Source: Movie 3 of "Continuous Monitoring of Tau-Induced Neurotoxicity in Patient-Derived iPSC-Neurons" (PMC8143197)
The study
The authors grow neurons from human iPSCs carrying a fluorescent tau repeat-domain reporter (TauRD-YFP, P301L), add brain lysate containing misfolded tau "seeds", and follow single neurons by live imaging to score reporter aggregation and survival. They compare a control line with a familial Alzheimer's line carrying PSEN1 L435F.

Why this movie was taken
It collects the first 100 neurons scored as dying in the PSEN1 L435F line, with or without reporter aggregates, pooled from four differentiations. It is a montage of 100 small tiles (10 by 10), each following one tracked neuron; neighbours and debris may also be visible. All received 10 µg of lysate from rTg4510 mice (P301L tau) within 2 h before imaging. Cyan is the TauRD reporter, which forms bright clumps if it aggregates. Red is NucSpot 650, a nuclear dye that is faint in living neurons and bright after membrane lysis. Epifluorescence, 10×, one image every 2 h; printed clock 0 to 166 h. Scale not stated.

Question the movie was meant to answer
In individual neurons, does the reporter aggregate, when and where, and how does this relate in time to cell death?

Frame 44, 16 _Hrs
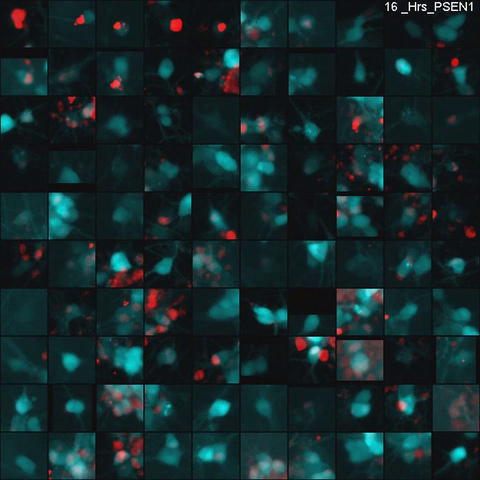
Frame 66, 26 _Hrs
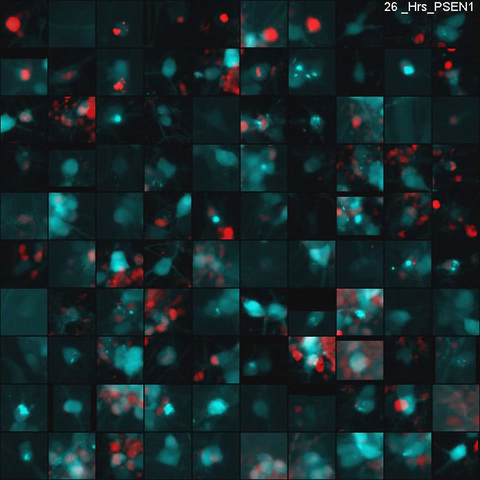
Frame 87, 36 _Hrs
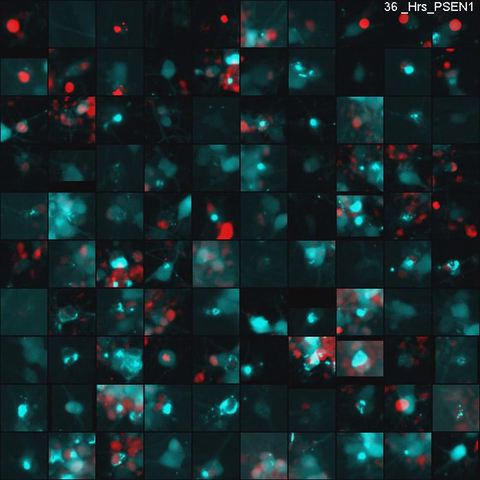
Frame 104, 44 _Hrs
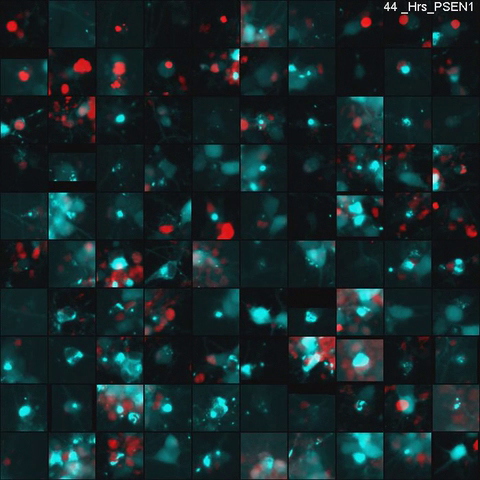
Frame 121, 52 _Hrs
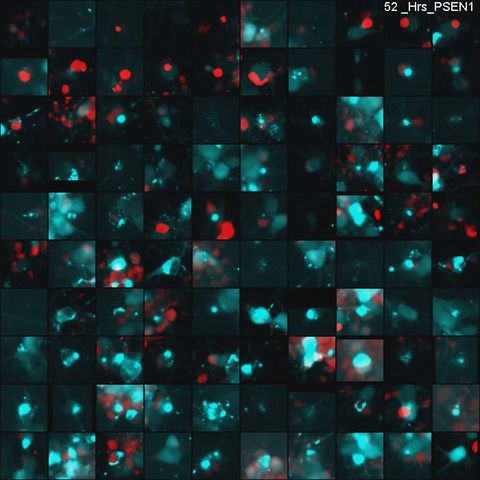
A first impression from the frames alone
A mitotic-like arrest is followed within hours by TauRD conversion, and about 90 h later by a multilobed nucleus at lysis. Seen: the cell keeps an intact reporter ring around compact, lobed NucSpot from about 28 to 38 h. It then loses the compact signal, becomes speckled by 42-44 h and carries a bright deposit by about 52 h. When NucSpot floods at about 130 h, the stained nucleus has several lobes beside the clump, and these separate later. The notes treat the lobes as fragmentation at death. Inference: one history could link all three steps: prolonged mitotic-like arrest, exit without division (slippage) leaving a multilobed or micronucleated nucleus, then survival for days with an aggregate. Mitotic exit might also expose or mix cytosolic seeds with reporter. Known: slippage can leave multilobed nuclei, and cell-cycle re-entry has been proposed in Alzheimer neurons. This is one cell, and its neuronal identity is unproven.

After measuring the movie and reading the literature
A few tracked "neurons" pass through mitosis
About five of 200 cells followed as dying neurons rounded up in what looks like mitosis and survived it; four later formed a tau clump and one died without one, too few to say that mitosis helps tau to clump.

What cannot be tested here comes first: there is no neuronal marker, DNA measure, lamin stain or unseeded movie, so cell identity, ploidy and cause stay open.

The first reader's sequence is real in its one cell. Chromatin condenses at 26 h, the cell rounds, and a compact, lobed or ring-like NucSpot body sits inside an intact reporter rim from 28 to 38 h. The signal is gone by 42 h and the cell flattens and lives on. Specks appear at 42-44 h, a solid deposit by about 52 h, and the nucleus floods at 130 h as several lobes beside the clump. A dead neighbour does not fit: the body arises from the cell's own nucleus, stays central and reverses.

Cells the reader did not list make mitosis likely. In all, 3 of 100 PSEN1 tiles and 2 of 100 control tiles show such an event, with a clear plate in (9,10), (2,6) and control (9,3). No two daughters are seen in the three PSEN1 cells; both control cells appear to split. With small crops and five cells selected for death, this says nothing about genotype. Some events were probably missed.

A mitotic origin of the odd nuclei has some support. The three PSEN1 cells have unusually large, irregular lysis nuclei among 33 (p about 0.001; 0.004 for the two besides the index), and (2,6) has no clump to mould it. Against it, (9,10) was lobed before its plate, control (9,3) has a small lysis nucleus, and the index nucleus is unresolved from 44 to 118 h. About 30% of the index cell's reporter is missing at 42 h, so a lost daughter is not excluded.

A mitosis-to-clump link is not shown. Four of five clumped within 18 h, against matched backgrounds of 21-50%: p 0.026, or 0.049 without the index cell. At 24 h these become 0.058 and 0.096, at 12 h only two of five had clumped, and the window was post hoc. (2,6) died without a clump, only one body of each control pair converted, and both Movie 1 neurons clumped without a seen mitosis.

The passages of the paper that I read mention FUDR against dividing non-neuronal cells but no mitosis in tracked cells; none of its six figures marks one. The nearest paper opened, PMC6418114, shows forced mitosis and exit without division in neurons. What is left is practical: a few cells scored as dying neurons, in both lines, were apparently cycling.

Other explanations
1. Dead neighbour or corpse overlying the cell (0.04). For: debris is common. Against: arises from the cell's own nucleus at 26 h, central for six time points while the cell rounds, a faint nucleus follows.
2. Pyknosis or transient apoptosis with recovery (0.03). For: compaction, blebbing at 38 h. Against: reporter retained, reflattening, about 90 h survival; clear plates in 3 other cells.
3. Completed or unequal division with a daughter lost from the crop (0.25). For: extra cyan lobes at 38 h, about 30% reporter loss, small faint nucleus at 42 h. Against: no second cell or nucleus seen later in the tile. Not excluded.
4. Lobes at lysis are death fragmentation or moulding by the clump (0.4 as sufficient cause in the index cell). For: paper describes fragmentation; 8 of 33 clean PSEN1 and about 12 of 59 control lysis nuclei have solidity below 0.85; crescent at 122-128 h. Against: (2,6) is curved without a clump; the three mitotic PSEN1 cells are extreme as a set.
5. Timing between mitosis and clumping is coincidence (0.85). For: background 21-50% per 18 h; result depends on the window; Fig. 4B rises most steeply at about 20-45 h in PSEN1; (2,6) never clumps; both Movie 1 neurons clump without a seen mitosis. Against: 4 of 5 within 18 h, p 0.026 post hoc.

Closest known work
Nearest opened: PMC6418114 (passages). Primary neurons forced through the cell cycle enter M-phase; few divide, others exit without division, become multinucleated and recover the axon initial segment. Same: M-phase entry, exit without division, survival. Differs: forced by cyclin E/Cdk2 with checkpoint abrogation, no tau seeding, neuronal identity established.
PMC12934672 (opened, passages): HEK293T tau biosensor live imaging; in about 20% of cells forming nuclear aggregates, a cytoplasmic aggregate came first, then mitosis, then the nuclear aggregate. Same: mitosis and seeded tau followed live. Differs: aggregate precedes mitosis, cell line, nuclear deposits.
PMC4562906 (opening only): extended mitotic arrest and slippage give multinucleate senescent cells; no tau.
PMC6335264 (opening only): tau and microtubules deform neuronal nuclei without mitosis; other source of lobing.
PMC2748684 (opening only): AAV-tau, cell-cycle re-entry without tangles.
PMC6855267 (opening only): review of neuronal aneuploidy.
PMC8143197: source paper, opened.
Left as new: unforced mitosis-like events in about 5 of 200 cells tracked as dying seeded iPSC neurons, with their later clump and death times; not found in the papers searched.

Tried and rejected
- Ring-and-core scan of both montages: mostly lysis onset or debris; review of selected strips showed (8,4) and (9,10).
- Reversible-condensation scan (a first version, a check, returned nothing and was discarded) recovered (8,4), (9,10), (2,6) and control (9,3); other hits were debris, tracking jumps or pre-lysis swelling.
- Transient scan, top 30 hits per movie: no new plate. It did not flag control (10,6), so mitoses with faint dye can be missed and 5 of 200 is a minimum count.
- Large lysis nucleus as a general mark of past mitosis: fails in control (9,3).
- Timing test: window-dependent; automated onset also gives false early onsets in bright cells, which shrinks the matched pools.
- PSEN1 versus control outcome (0 of 3 versus 2 of 2 visibly dividing): too few, and selected for death; not claimed.
- Dead-neighbour rival: rejected.

